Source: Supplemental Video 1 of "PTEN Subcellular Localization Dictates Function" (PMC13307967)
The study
The authors use retroviruses in the mouse hippocampus to delete the endogenous Pten gene from developing dentate gyrus granule neurons and replace it with tagged or targeted human PTEN, then examine PTEN distribution and neuron shape.

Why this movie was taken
To follow tagged PTEN in living, growing neurons. A Pten flx/flx x Ai14 mouse was injected at postnatal day 7 with retrovirus carrying PTEN-Halo9-T2A-Cre; an acute slice was imaged live by 2-photon 9 days later. Cyan: PTEN-Halo9 labelled with JF669 dye. Red: tdTomato, a cytoplasmic fill switched on by Cre; overlap looks pale or white. Each frame is a maximum projection of 29 planes (0.5 µm steps), every 2 min for about 1 h (clock 0 to 58 min). The same recording is shown in successive passes: balanced contrast, then contrast optimised for PTEN-Halo9, then for tdTomato, so brightness jumps between passes are display changes. Bleaching and drift were corrected; black borders can come from alignment. Scale bar 10 µm.

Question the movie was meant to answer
Where is PTEN-Halo9 within the neurons compared with tdTomato, and does its distribution change over time?

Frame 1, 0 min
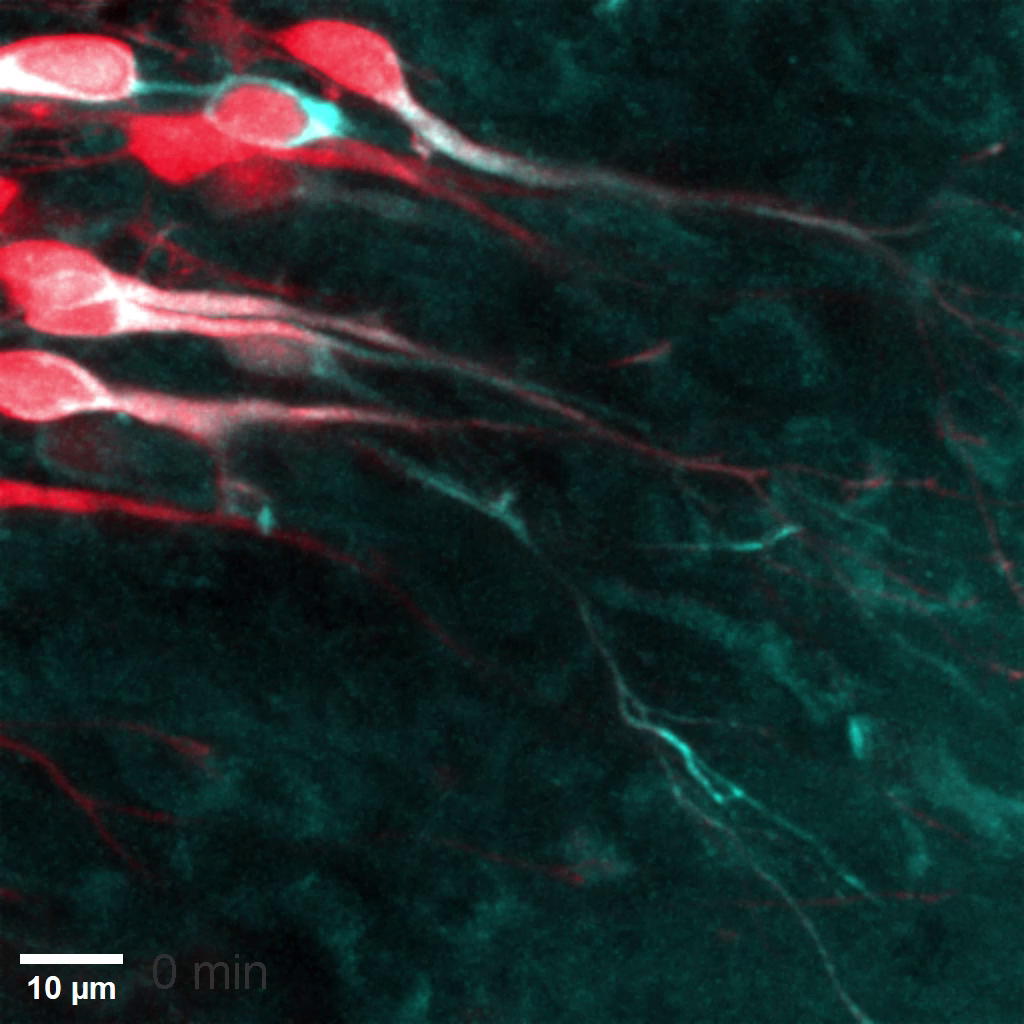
These are young dentate granule neurons, their somata packed in the cell layer and their apical dendrites reaching into the molecular layer, where they branch and will receive input. PTEN normally restrains this growth by dephosphorylating PIP3 at membranes, which opposes PI3K-AKT-mTOR signalling; in other work, losing it enlarges somata and overgrows dendrites. Here Cre deletes endogenous Pten and switches on tdTomato, while PTEN-Halo9 replaces the lost protein. Because tdTomato simply fills the cytoplasm, places where PTEN departs from it may reveal binding, exclusion or transport.

The neurons are already polarised, with tapered apical trunks and fine distal branches. PTEN-Halo9 is mostly cytoplasmic: in several somata it forms a rim and a strong accumulation at the dendrite base, while the central, presumably nuclear, region is dominated by tdTomato. It continues along the trunks, and some thin distal segments, notably just beyond a branch point, are rich in PTEN relative to tdTomato. That could be local enrichment, or processes from neurons with little tdTomato.

Neighbouring cells differ widely; some show tdTomato with little detectable PTEN-Halo9, probably reflecting uneven expression or viral silencing. The diffuse neuropil haze is probably residual dye or autofluorescence. Whether any enrichment is stable or moving needs later frames.

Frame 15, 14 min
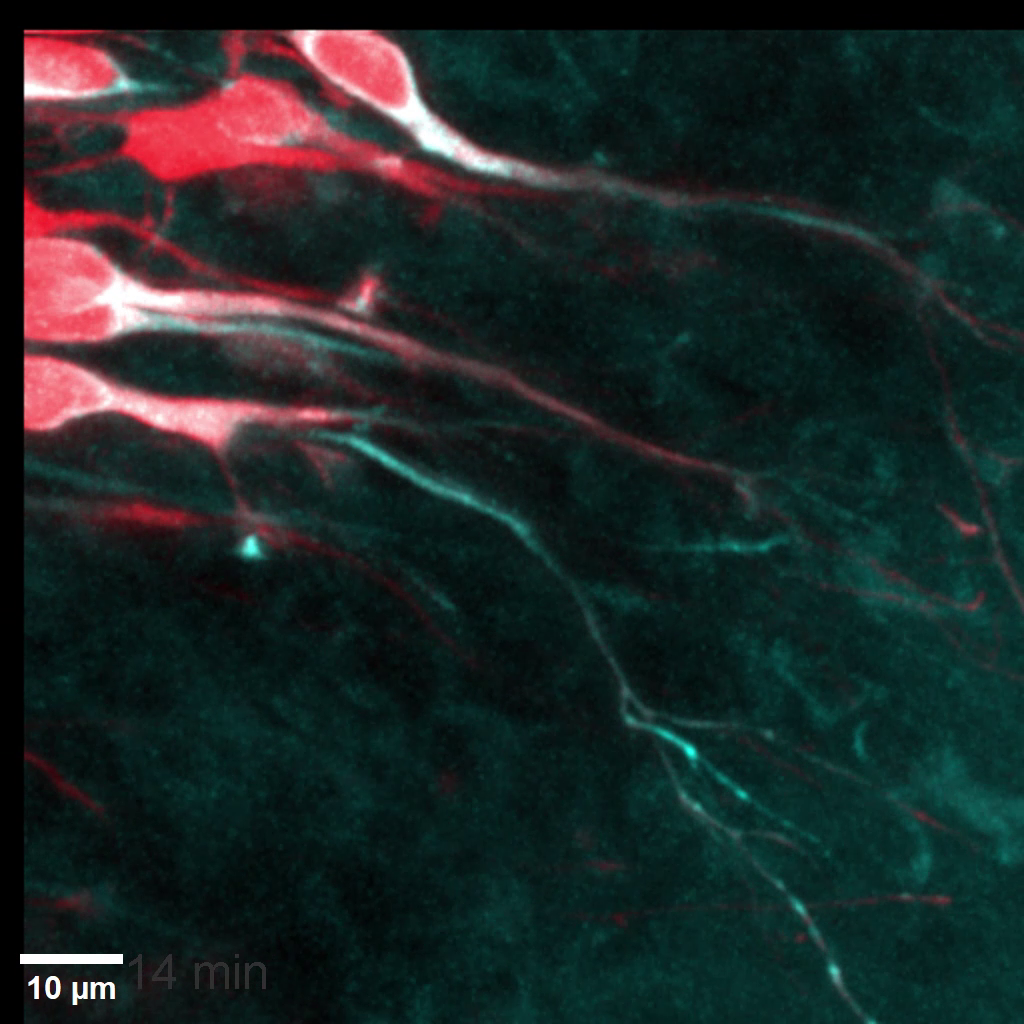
These dendrites are still remodelling. A stub on the upper paired trunk lengthens into a short, branched protrusion, with PTEN at its base and tdTomato dominating its finest tips. A side twig on the long, PTEN-rich dendrite shrinks away by about 12 min, although its parent shaft stays bright. Such turnover, probably driven by actin, would let young granule cells sample sites for branches and contacts; in slice cultures, newborn granule cells also extend and withdraw dendritic segments (PMC5335612).

PTEN-Halo9 stays unevenly distributed. The fine process hanging from the lower trunk keeps a PTEN-rich, relatively tdTomato-poor tip that brightens and enlarges into a wedge by 10-12 min, perhaps a growth-cone-like ending or a neighbour's process. The enriched segment beyond the branch point persists but its bright spots rearrange. Beads also become clearer along the sister branch; the brightest gains tdTomato together with PTEN, so it is probably a filling varicosity rather than PTEN gathering alone.

The fading PTEN cap on one upper soma is probably depth drift, since nearby structures dim too. The long dendrite's proximal shaft gains both markers, so it is probably coming into the imaged depth rather than receiving PTEN.

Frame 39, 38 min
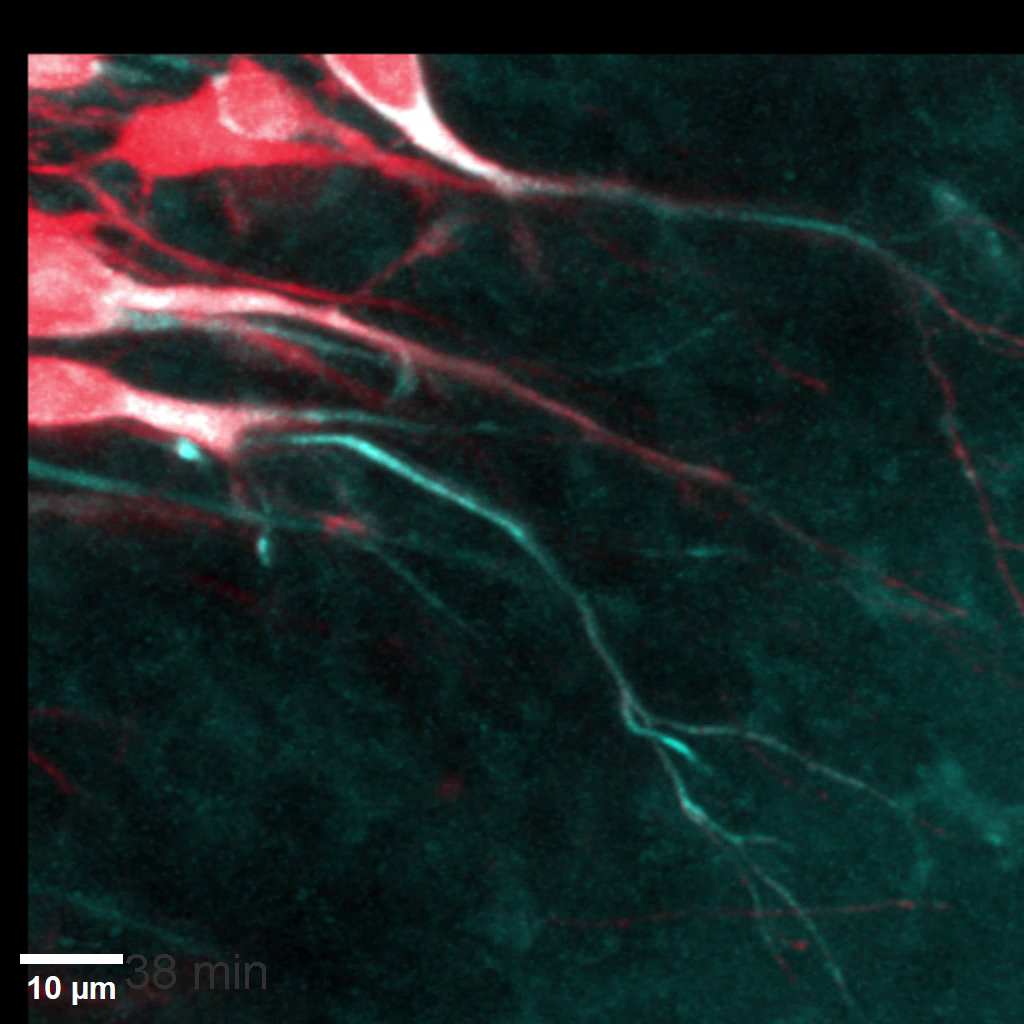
The young dendrites keep testing their surroundings, extending some protrusions while withdrawing others. The branched stub on the upper paired trunk becomes a process that spans the gap toward the uppermost dendrite by 20-22 min, then thins to a thread. From 34 min a swelling with a flared, growth-cone-like outline forms at its trunk end and travels outward, reaching the far half by 38 min. Twigs fan out beneath the long dendrite at 18-22 min, then fade by 30 min, across an abrupt shift of the sample at 28 min.

PTEN-Halo9 differs among these structures. A compact, PTEN-rich bulb appears beneath the lower trunk by 18 min and persists, whereas the spanning process becomes mostly tdTomato, with faint PTEN that moves along with its swelling. PTEN can thus travel with cytoplasm without accumulating; the enrichment elsewhere may come from local recruitment or from different parent cells. Where PTEN gathers, it might limit PIP3-driven growth.

The long dendrite's shaft stays PTEN-rich. Beyond the branch point, the enriched segment shortens, and the sister branch's far bead loses both markers by 32 min, as when a varicosity disperses or leaves the imaged depth.

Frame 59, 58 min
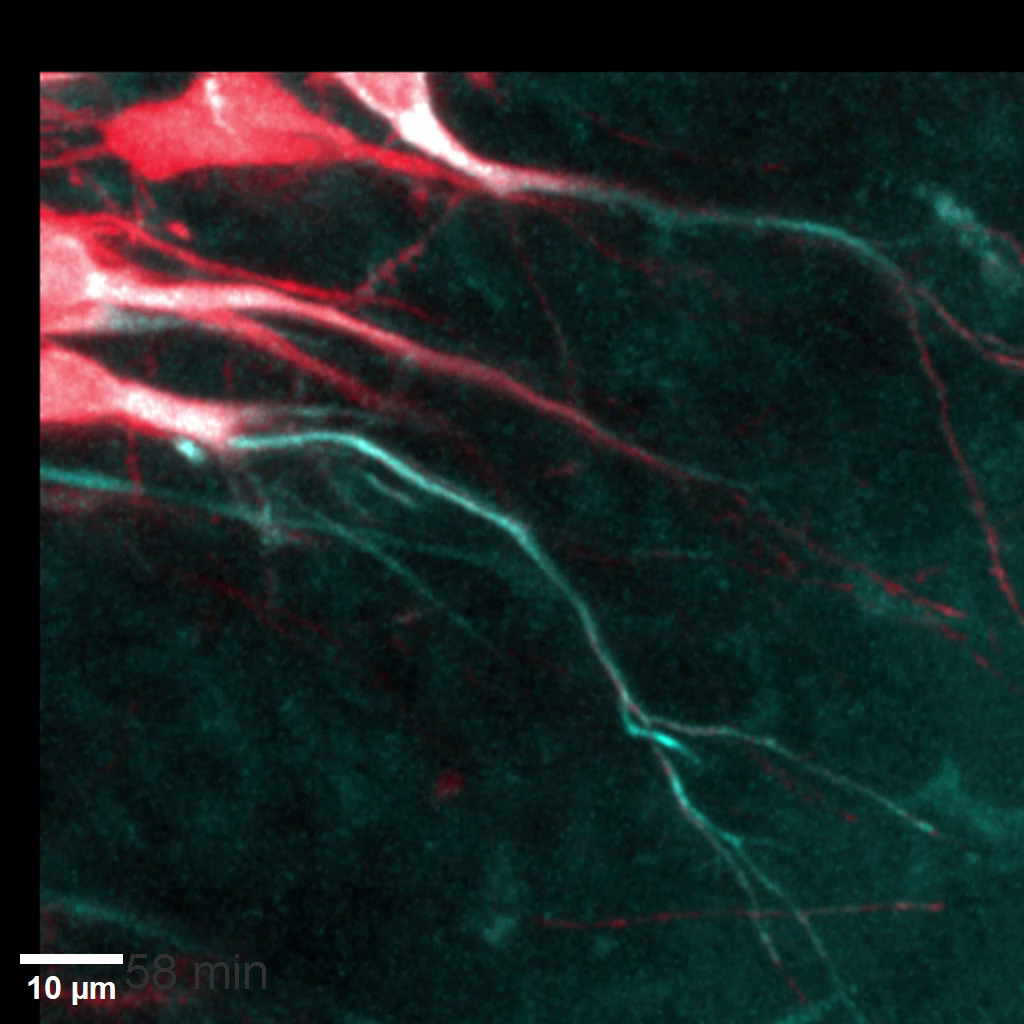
Over the hour, the neurons keep their main dendrites while continuing to remodel finer processes, and PTEN-Halo9 follows both patterns. The long dendrite's shaft stays PTEN-rich and can now be traced back to the trunk. Its PTEN and tdTomato have risen together, roughly two- to fourfold, so the shaft has probably come further into the imaged depth. Its high PTEN per tdTomato has changed little and looks like a property of the whole process, perhaps of a neuron expressing much PTEN, rather than a passing wave or a local build-up.

A thin process descends from beneath the uppermost dendrite toward the paired trunk, lengthening by roughly 10 µm; its blunt leading end at 44-50 min becomes a fine thread by 58 min. It carries tdTomato and only faint PTEN. A nearly PTEN-free process runs under that dendrite, so its parent is uncertain. By contrast, a process beneath the long dendrite appears as PTEN spots at 48 min and becomes a short thread as PTEN-rich as the shaft, so it is probably its twig. Protrusions thus contain different amounts of PTEN, potentially tuning PIP3 locally, though PIP3 is not measured here.

The hanging process loses its compact PTEN tip as fine strands become visible. The sister branch is again traceable farther out, making its earlier retraction less likely. Changing soma outlines suggest depth drift, so the vanished PTEN hook near the paired trunk need not have retracted.

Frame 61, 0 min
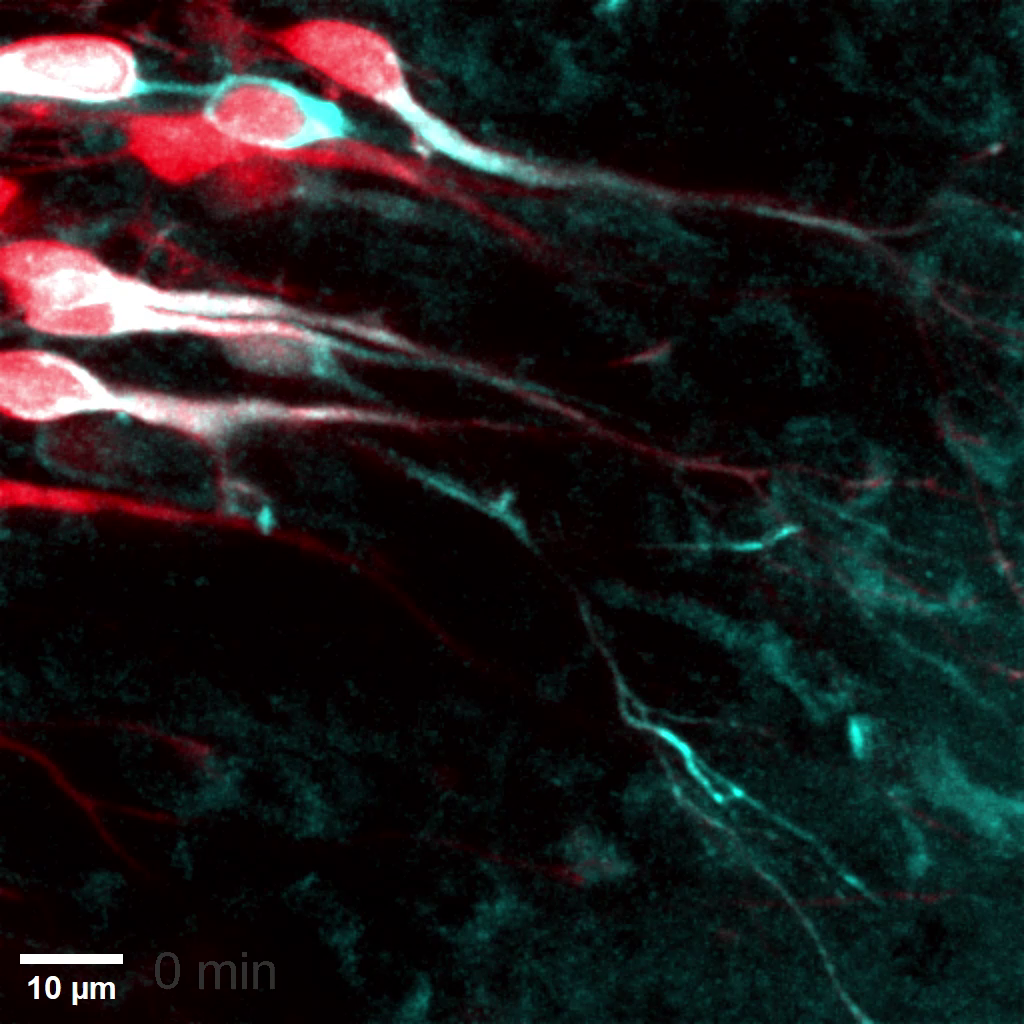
The recording has restarted, so this return to 0 min is not a biological reversal. It sets the neurons' first and last states side by side, now in the PTEN-weighted display. At the start, PTEN-Halo9 fills the perinuclear cytoplasm and dendrite bases, while tdTomato dominates the presumed nuclei. This fits a largely cytoplasmic pool that can act on PIP3 when it reaches membranes.

Two faint somata, beneath the paired and lower trunks, carry low levels of both markers, so they are probably dim or out-of-focus neurons with an ordinary marker balance. At the other extreme, a bright upper soma and the thick dendrite below the lower trunk are filled with tdTomato but show no detectable PTEN. Neurons here therefore differ strongly in how much PTEN they carry, which makes it plausible that some PTEN-rich, tdTomato-poor processes belong to particular cells rather than reflecting enrichment within one.

The thick tdTomato dendrite is absent at 58 min, when a thin PTEN-rich process lies there instead, and the clear nuclear outlines are lost. Wholesale replacement within an hour is unlikely, so the imaged depth probably shifted, and the proximal part of the long dendrite may likewise have entered the volume.

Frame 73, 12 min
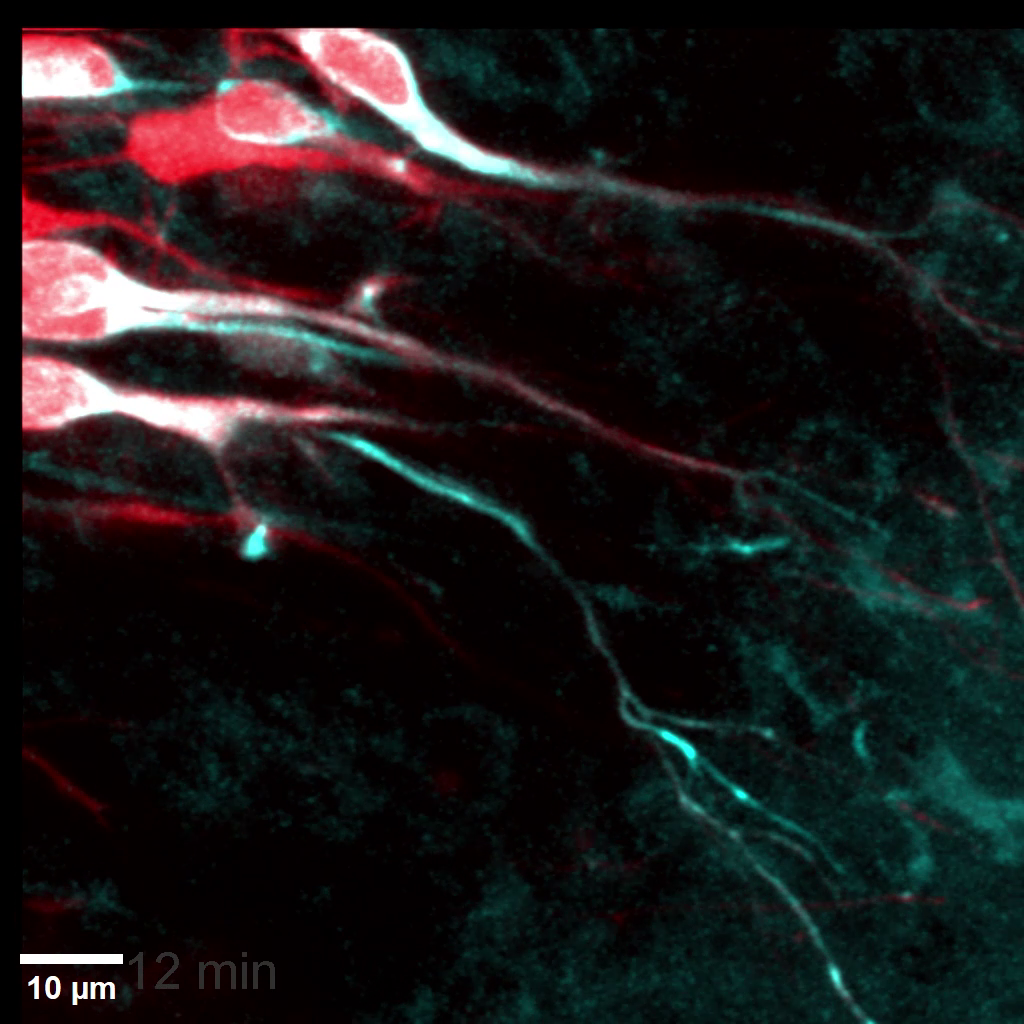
With the display weighted toward PTEN-Halo9, the same first 12 minutes show more clearly that PTEN is unevenly held within these remodelling dendrites. The stub on the upper paired trunk shows a PTEN-containing foot by 4 min and stands up by 8 min; by 12 min PTEN sits as a knot in it while its fine tips carry mainly tdTomato. Its PTEN per tdTomato is close to the parent trunk's, so PTEN probably enters with the cytoplasm, and the finest tips may simply hold too little to detect. The hanging process swells into a larger PTEN-rich wedge, whereas the long dendrite's side twig shrinks away after 8 min.

Beyond the branch point, PTEN contracts into a short segment and a separate bead. Another bead sharpens far along the sister branch, but tdTomato sharpens there too, so a varicosity is forming rather than PTEN clustering by itself. Neither bead visibly travels.

The lower paired process loses tdTomato but keeps PTEN. Meanwhile one upper soma gains a PTEN rim as its neighbour loses its cap, and the thick tdTomato dendrite dims. Such simultaneous, unrelated changes favour a depth shift over PTEN relocation.

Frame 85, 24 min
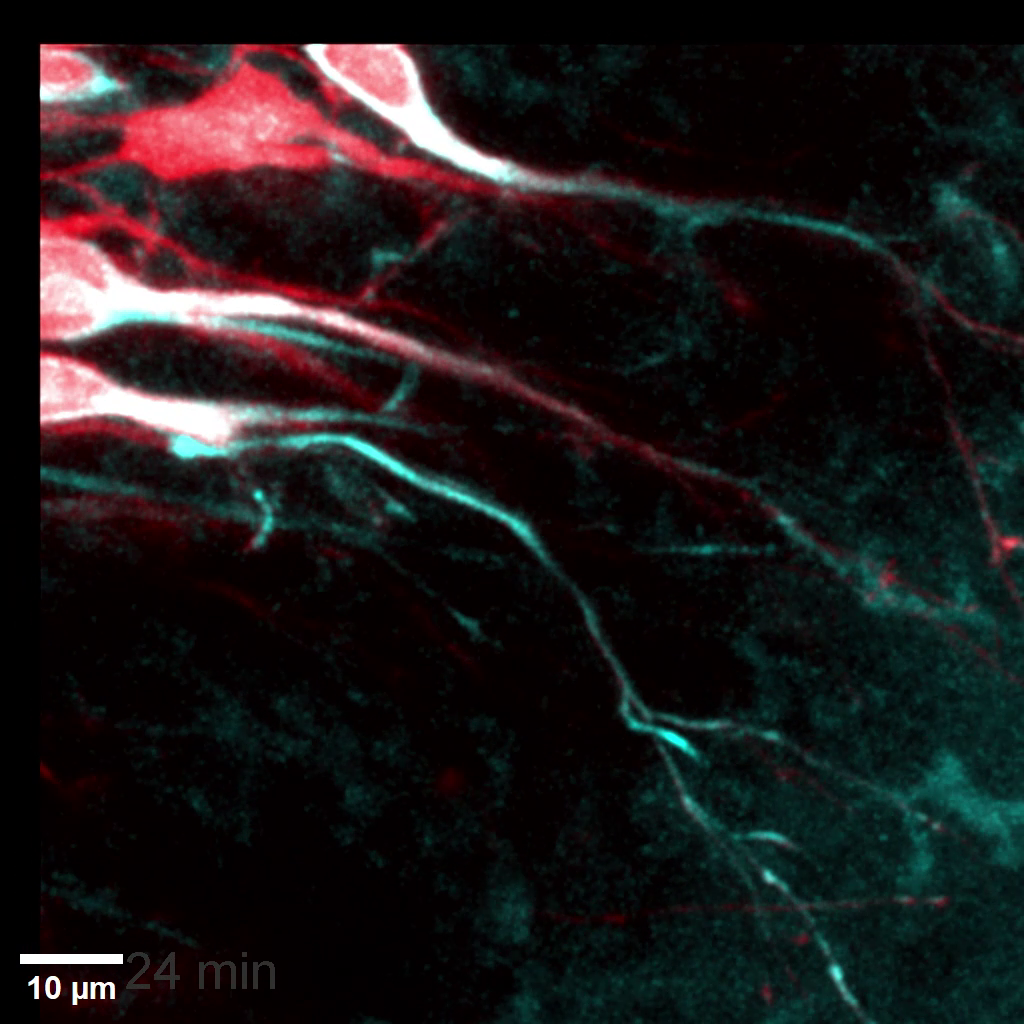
The long dendrite's PTEN-rich shaft now appears to reach the bulb beneath the lower trunk. The bulb emerges at 18 min and enlarges, and by 24 min a PTEN-rich strand joins the two in projection. The bulb could be part of this process, perhaps from a neighbouring neuron, or merely lie against it. Drift could be bringing it into view, since an upper soma loses its PTEN rim over the same minutes.

Fine protrusions keep remodelling. On the paired trunk, the stub's PTEN knot gives way to a hook reaching outward by 22 min, then fades as a tdTomato-rich process lengthens. PTEN therefore can enter new protrusions, but does not stay in this one. A PTEN-rich twig from the lower process extends toward the paired trunk, mainly after 20 min, while the hanging wedge thins into a beaded thread.

Beyond the branch point, the separate bead disappears. The far sister-branch bead stays put and holds tdTomato as well as PTEN, so it is probably a stationary varicosity rather than PTEN in transport or a PTEN-only deposit.

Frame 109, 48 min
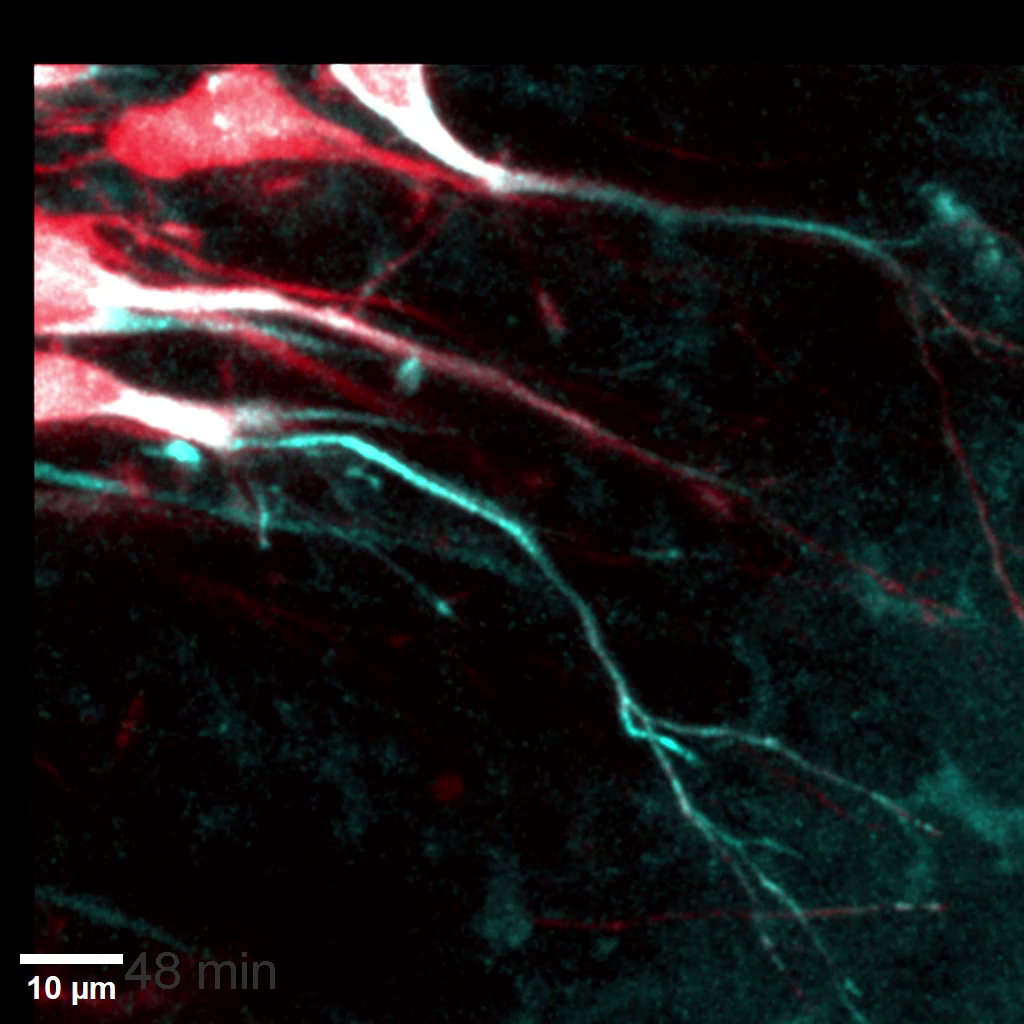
Fine processes keep extending and withdrawing while PTEN-Halo9 stays strong in the long dendrite's shaft. A process descends from beneath the uppermost dendrite toward the paired trunk, visible by 34-36 min and still advancing at 48 min; PTEN is faint in its blunt leading part and mostly undetectable in its stalk. On the opposite side, the stub's outward thread persists while a swelling passes along it: PTEN brightens at its base at 34 min, midway at 36 min and farther out at 38-40 min, then fades. This is the clearest outward movement of PTEN so far, and it accompanies cytoplasm rather than running ahead of it.

Elsewhere PTEN condenses. The twig bridging to the paired trunk loses its lower link after about 34 min and gathers into a bulb beside that trunk, consistent with retraction, so its origin in the lower process is uncertain. The hanging process rounds into a PTEN-rich knob at 32-36 min, then stretches back into a thread.

The bulb beneath the lower trunk rounds up apart from the long shaft, so any continuity between them is doubtful. The far sister-branch bead fades by 32 min together with its tdTomato, as when a varicosity disperses or leaves the imaged depth; the upper soma's returning and then weakening PTEN rim shows that depth also changed.

